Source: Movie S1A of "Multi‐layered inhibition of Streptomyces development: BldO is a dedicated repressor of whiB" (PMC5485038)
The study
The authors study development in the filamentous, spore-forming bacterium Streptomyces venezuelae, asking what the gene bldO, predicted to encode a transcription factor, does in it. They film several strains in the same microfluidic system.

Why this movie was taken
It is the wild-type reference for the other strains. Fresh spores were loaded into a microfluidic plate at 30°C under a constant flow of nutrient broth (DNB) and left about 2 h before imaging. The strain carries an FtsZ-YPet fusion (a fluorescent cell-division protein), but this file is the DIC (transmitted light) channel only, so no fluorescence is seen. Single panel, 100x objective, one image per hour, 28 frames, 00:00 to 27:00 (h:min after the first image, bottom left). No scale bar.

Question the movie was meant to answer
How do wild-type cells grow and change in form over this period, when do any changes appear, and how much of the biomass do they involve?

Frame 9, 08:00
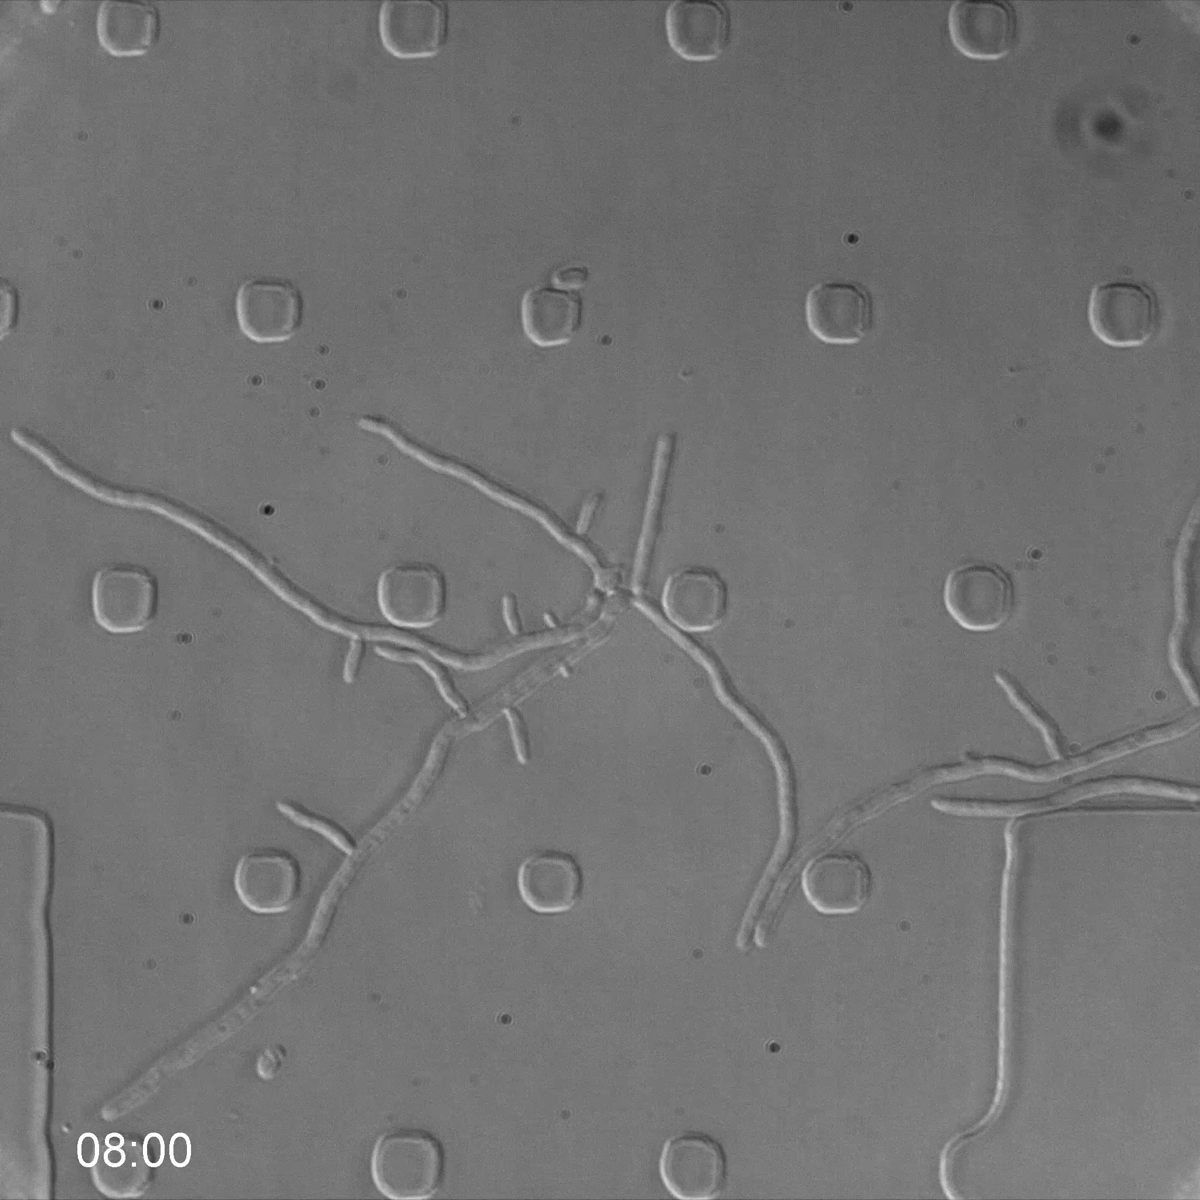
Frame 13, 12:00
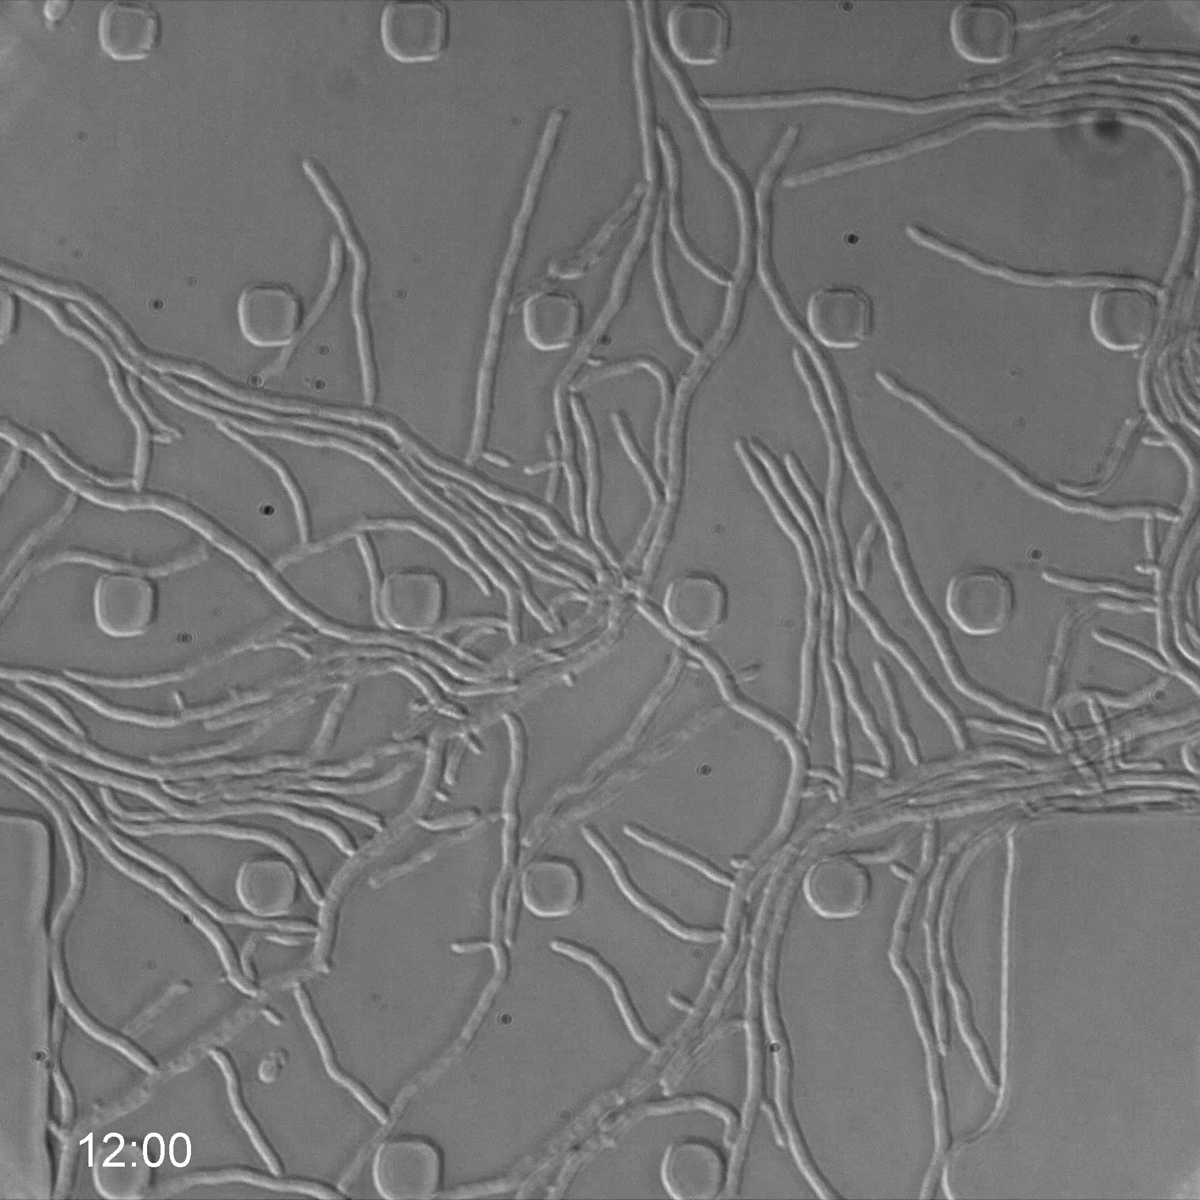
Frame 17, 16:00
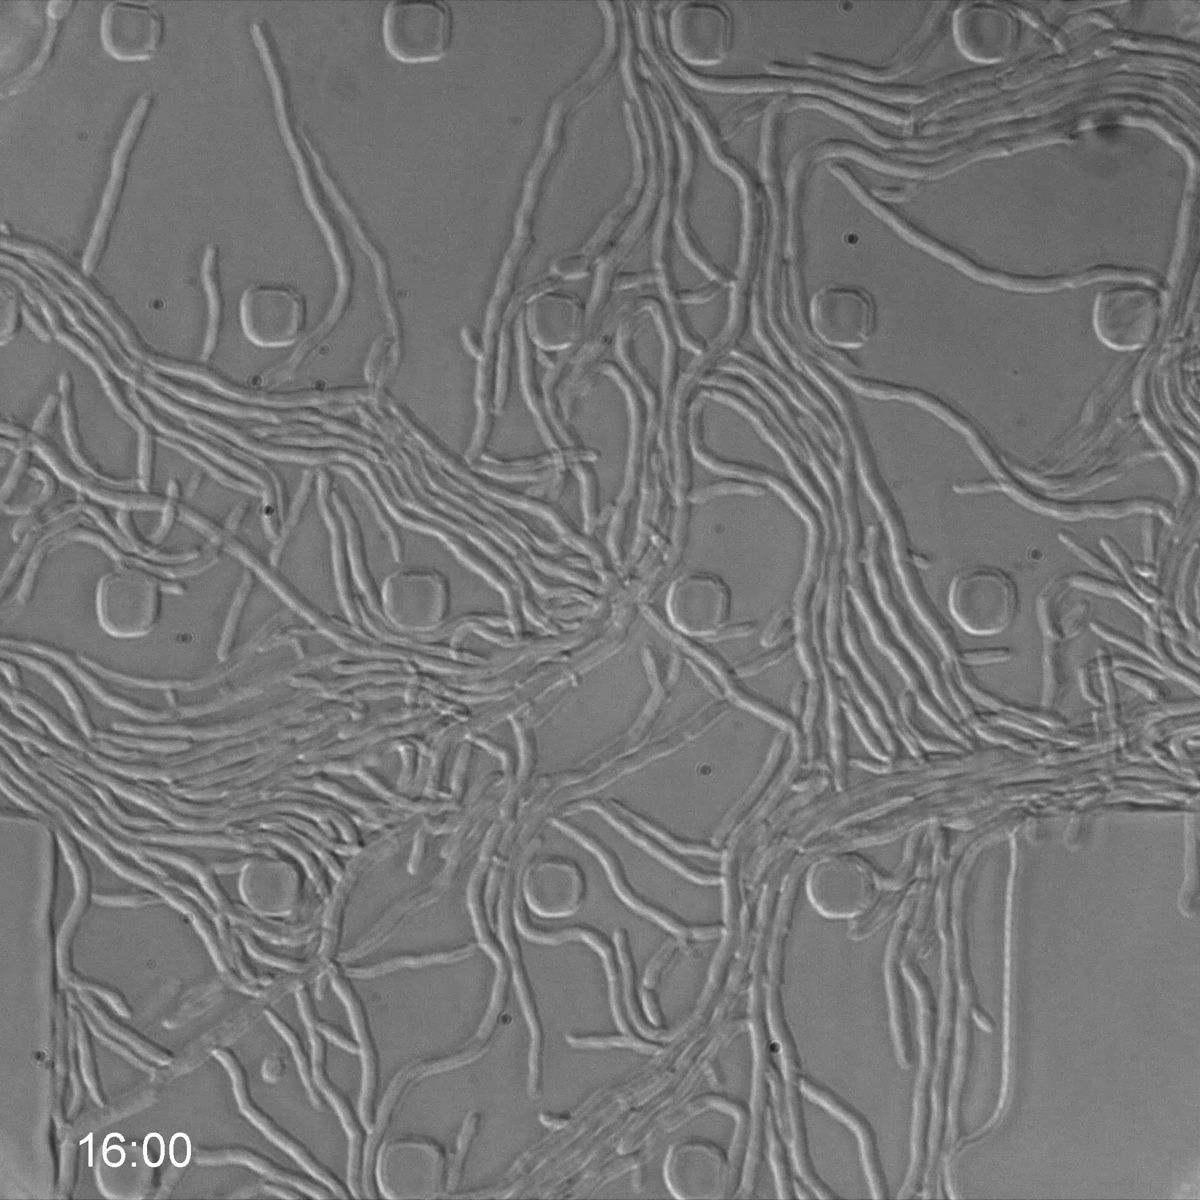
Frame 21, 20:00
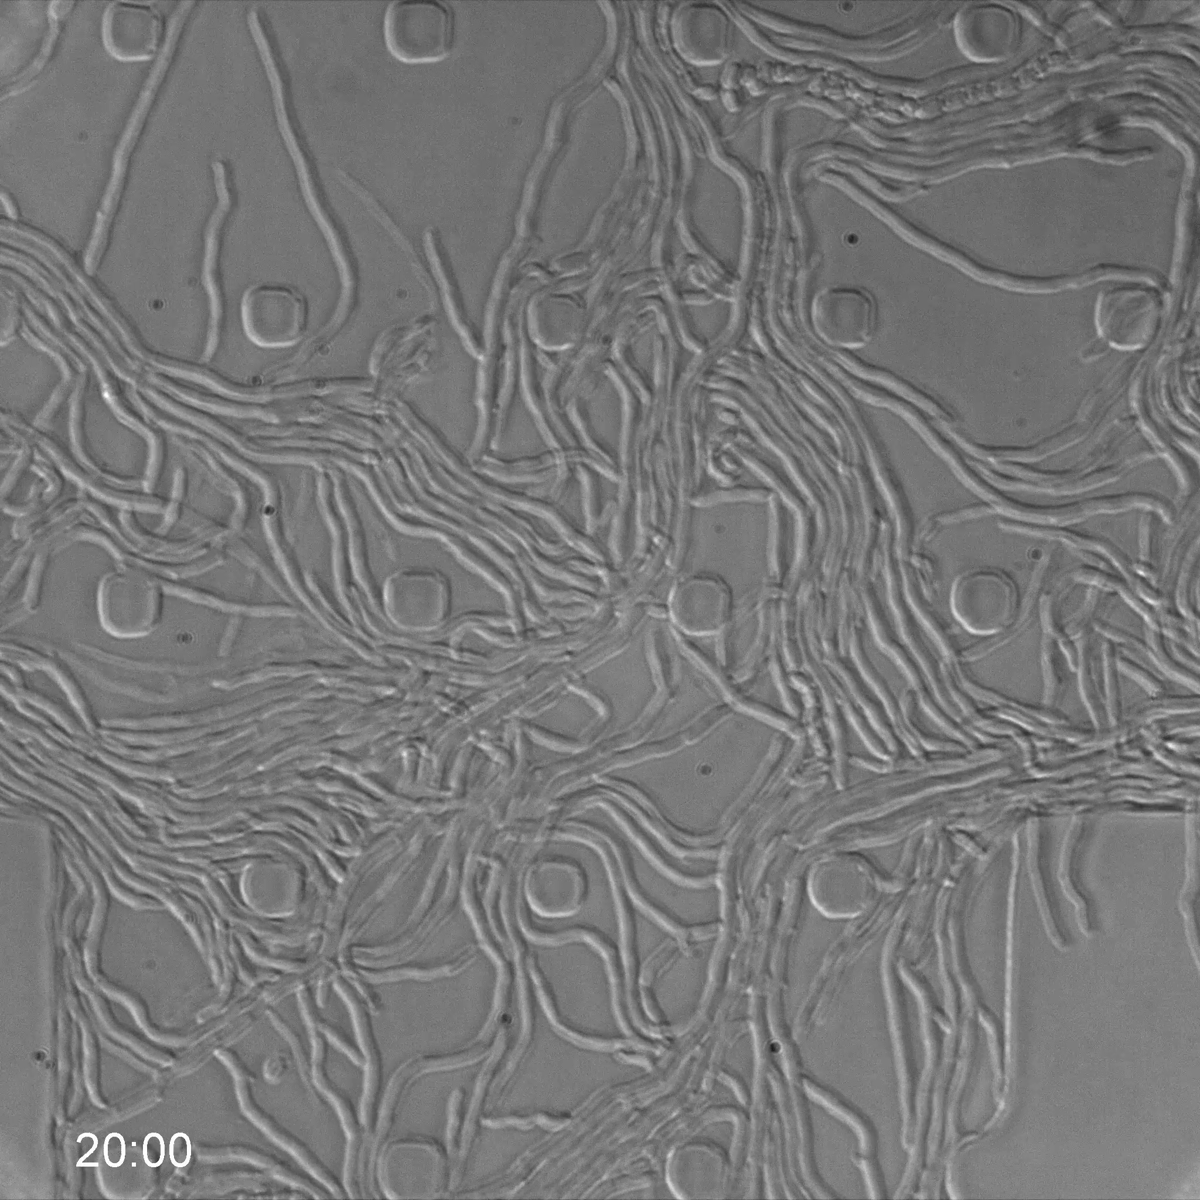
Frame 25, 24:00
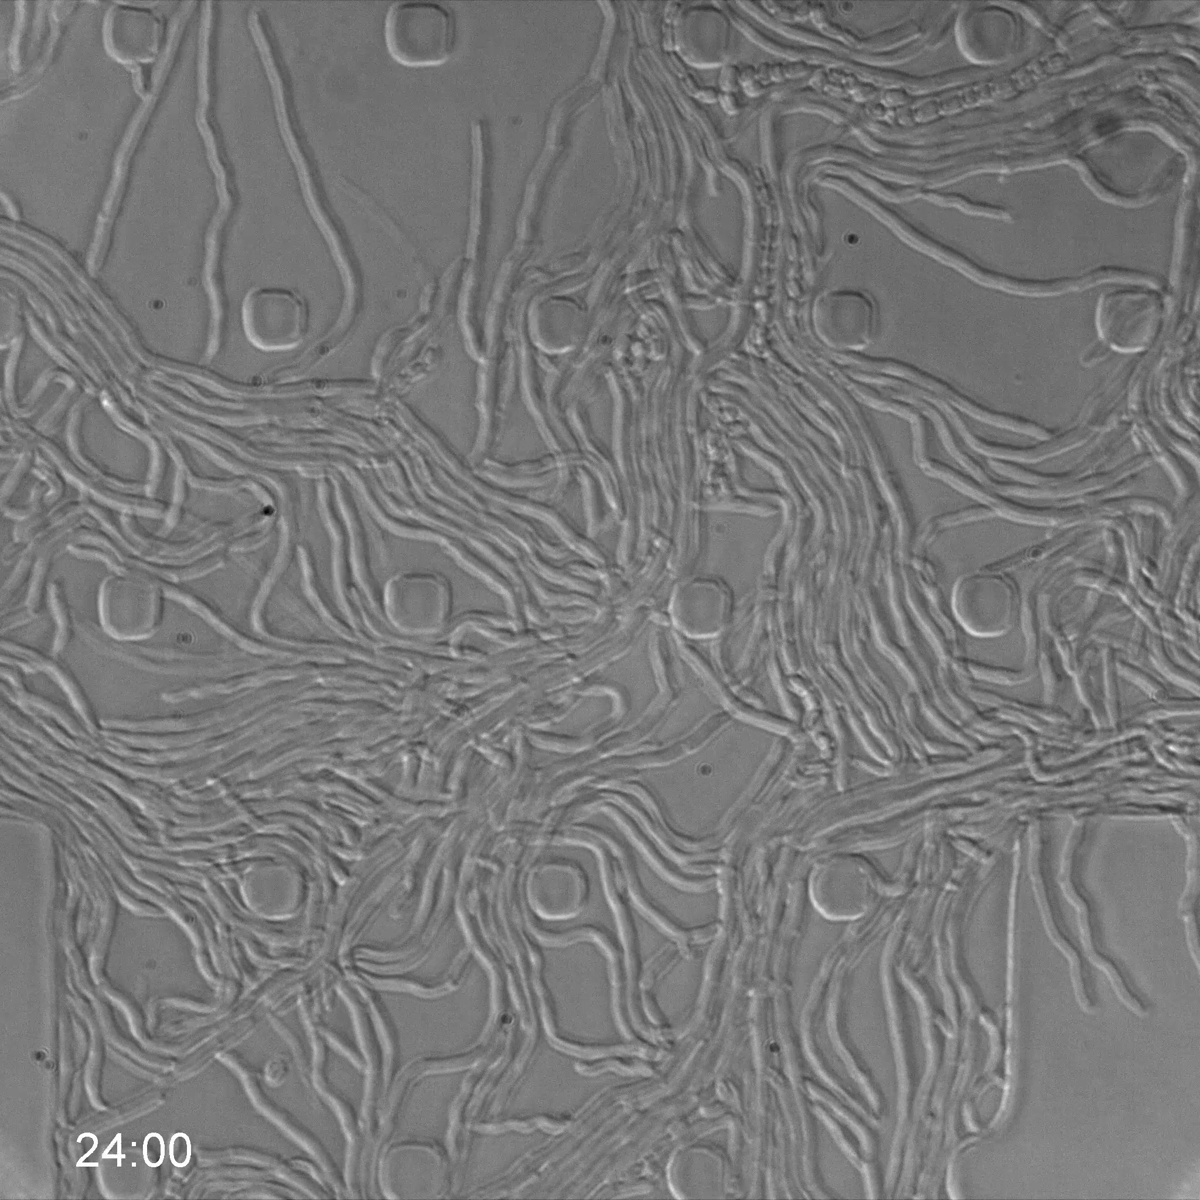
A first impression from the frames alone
Single-tip extension seems to fall about five- to tenfold under constant nutrient flow, starting before or with the first FtsZ ladders. Seen, as rough eye estimates in post spacings: the two leftward founder hyphae advance about 0.6-0.9 spacing between 07:00 and 08:00. The tall hypha in the upper left area advances about half a spacing between 11:00 and 12:00 and much less in each later hour. Newer tips there make about 0.2 per hour near 16:00 and about 0.1 per hour at 19:00-23:00. The lower right pair is similar or slower late on. These tips lie in open space, so crowding alone does not explain it. Inference: the mycelium moves from a few fast tips to many slow ones. The cause could be wall precursor shared among more tips, local nutrient depletion despite flow, or a developmental slowdown that precedes ladders (14:00). The notes describe continuing growth but not this change in rate.

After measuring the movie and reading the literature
Bacterial thread tips slow about sevenfold with time
In one film of a thread-forming bacterium, all 8 growing tips measured late were slower than all 10 measured early (about sevenfold at the median), with the fall starting before the first spore-forming rings were visible; four tips in a sister film of a slightly different strain did not slow in the hours they could be followed, and the cause is untested.

Streptomyces hyphae lengthen at their tips, so tip speed shows how a young colony grows. Not tested here: speed against each tip's distance to the edge, and any change of flow, medium, light or strain. The cause therefore stays open, and tips were hand-picked.

What is seen in the wild-type movie is clear. Median tip speed falls from 0.95 post spacing per hour (07-08h) to 0.83, 0.67, 0.44 and then 0.16 (12-13h), and is about 0.1 later (from). All 8 late tips are slower than all 10 early ones, 6.8-fold at the median (4.0-8.2). It is not only a change in which tips are in view: 6 of 6 tips followed across the steepest hour slowed. Late tips are not uniform: one stops in open space, one makes 67-90 px/h, one recovers.

Three corrections. Frames 9 and 10, labelled an hour apart, show no growth; S3A has a like pair at 8 h, so a restart is likely and later S1 times probably read an hour late. The lower-right pair lies over the support block. The fall begins before visible ladders in the upper field: none at 12:00, faint at 13:00.

Other movies divide. S3A repeats it in 2 of 2 tips. S4A slows mildly. In S5A 4 of 8 tips after 13:00, all at the edge, average 0.70-1.03, though only one was followed to 18:00; the other 4 are slow. This speaks against one switch for every tip. But S5A lacks FtsZ-YPet and had shorter exposures, so the fusion or light remains a rival.

The best reading, at about 0.45, is a local effect of lying inside a filled, ageing mycelium. Against it, overall filling does not predict speed: at similar filled area the three movies give 0.16, 0.50 and 0.73. Tips within half a post spacing also differ 7- to 18-fold, which a shared medium alone does not explain.

The paper gives no tip speeds in the passages, Figure 3 or supplement text examined; the supplement's picture pages were not viewed. Nearest is the stop of sporogenic hyphae at Z-ring formation (PMC4852455); S. lividans tips were tracked only to 20% coverage (PMC6262040). What is left is a measured but largely expected slowing. A fair test would track edge and interior tips of one colony every 5-10 min, at two flow rates, with and without the fusion.

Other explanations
1. Developmental slowdown before sporulation, 0.2. For: it begins before visible ladders; growth stop at Z-ring formation is published. Against: 4 of 8 S5A tips stay fast after 13:00; tip O stopped with only scattered rings up to 18:00; the hypha with the first ladder had a tip moving about 175 px at 11-12h (read).
2. Nutrient or oxygen depletion despite the flow, 0.3, as a mechanism of the best explanation. For: edge fast, interior slow in S5A. Against: large differences between close tips. Not measured.
3. Growth shared among more tips, 0.1. Total hyphal length could not be measured, so this is untested.
4. The FtsZ-YPet fusion or its longer exposure (350 against 250 ms), 0.15. For: both movies with the fusion that were measured (S1A, S3A) slow strongly; both without it (S4A, S5A) slow less or not. Against: single S5A tips also stop. Not separable here.
5. Clock or frame-interval artefact as the cause, below 0.05: 0.95 before and 0.83 after the repeated frame; later fall is gradual and differs between tips.
(Rival 2 overlaps with the best explanation.)

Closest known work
Nearest: PMC4852455 (opened in passages): S. venezuelae FtsZ-YPet; sporogenic hyphae extend at a constant 7.6 um/h, slightly slower near the end, and stop as Z-rings form. Same: tip growth stops around septation. Left as new: slowing over hours in tips without ladders, and different fates of close tips.
PMC6262040 (opened in passages; S. lividans): branches grow at linear rates, tip rates fluctuate strongly, tracking ends at 20% coverage. Left: the decline at higher coverage.
PMC6727546 (opened in passages): tip rate 16.3 +/- 6.9 um/h; no late decline in what was read.
PMC6428758 and PMC5157956, opened in passages: no tip speed against time or density found.
Older growth-kinetics work (Allan and Prosser; Kretschmer), cited in PMC6262040, was not read and may already describe the decline.

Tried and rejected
Micrometre scale: ladder spacing (14 px for the stated 1.3 um) disagreed with the low-resolution figure scale bar, so post spacings are used. Lower-right pair: excluded (over the block). Frame-interval artefact: tested as cause and rejected. Overall filling as a predictor of speed: came out against (S1A 0.16, S4A 0.50, S5A 0.73 at similar filled area). Shared-growth idea and bldO tips (S2A, viewed): not measured. The first version of this report called S5A tips 'a' and 'c' close neighbours; they are about two post spacings apart and the pair is withdrawn.

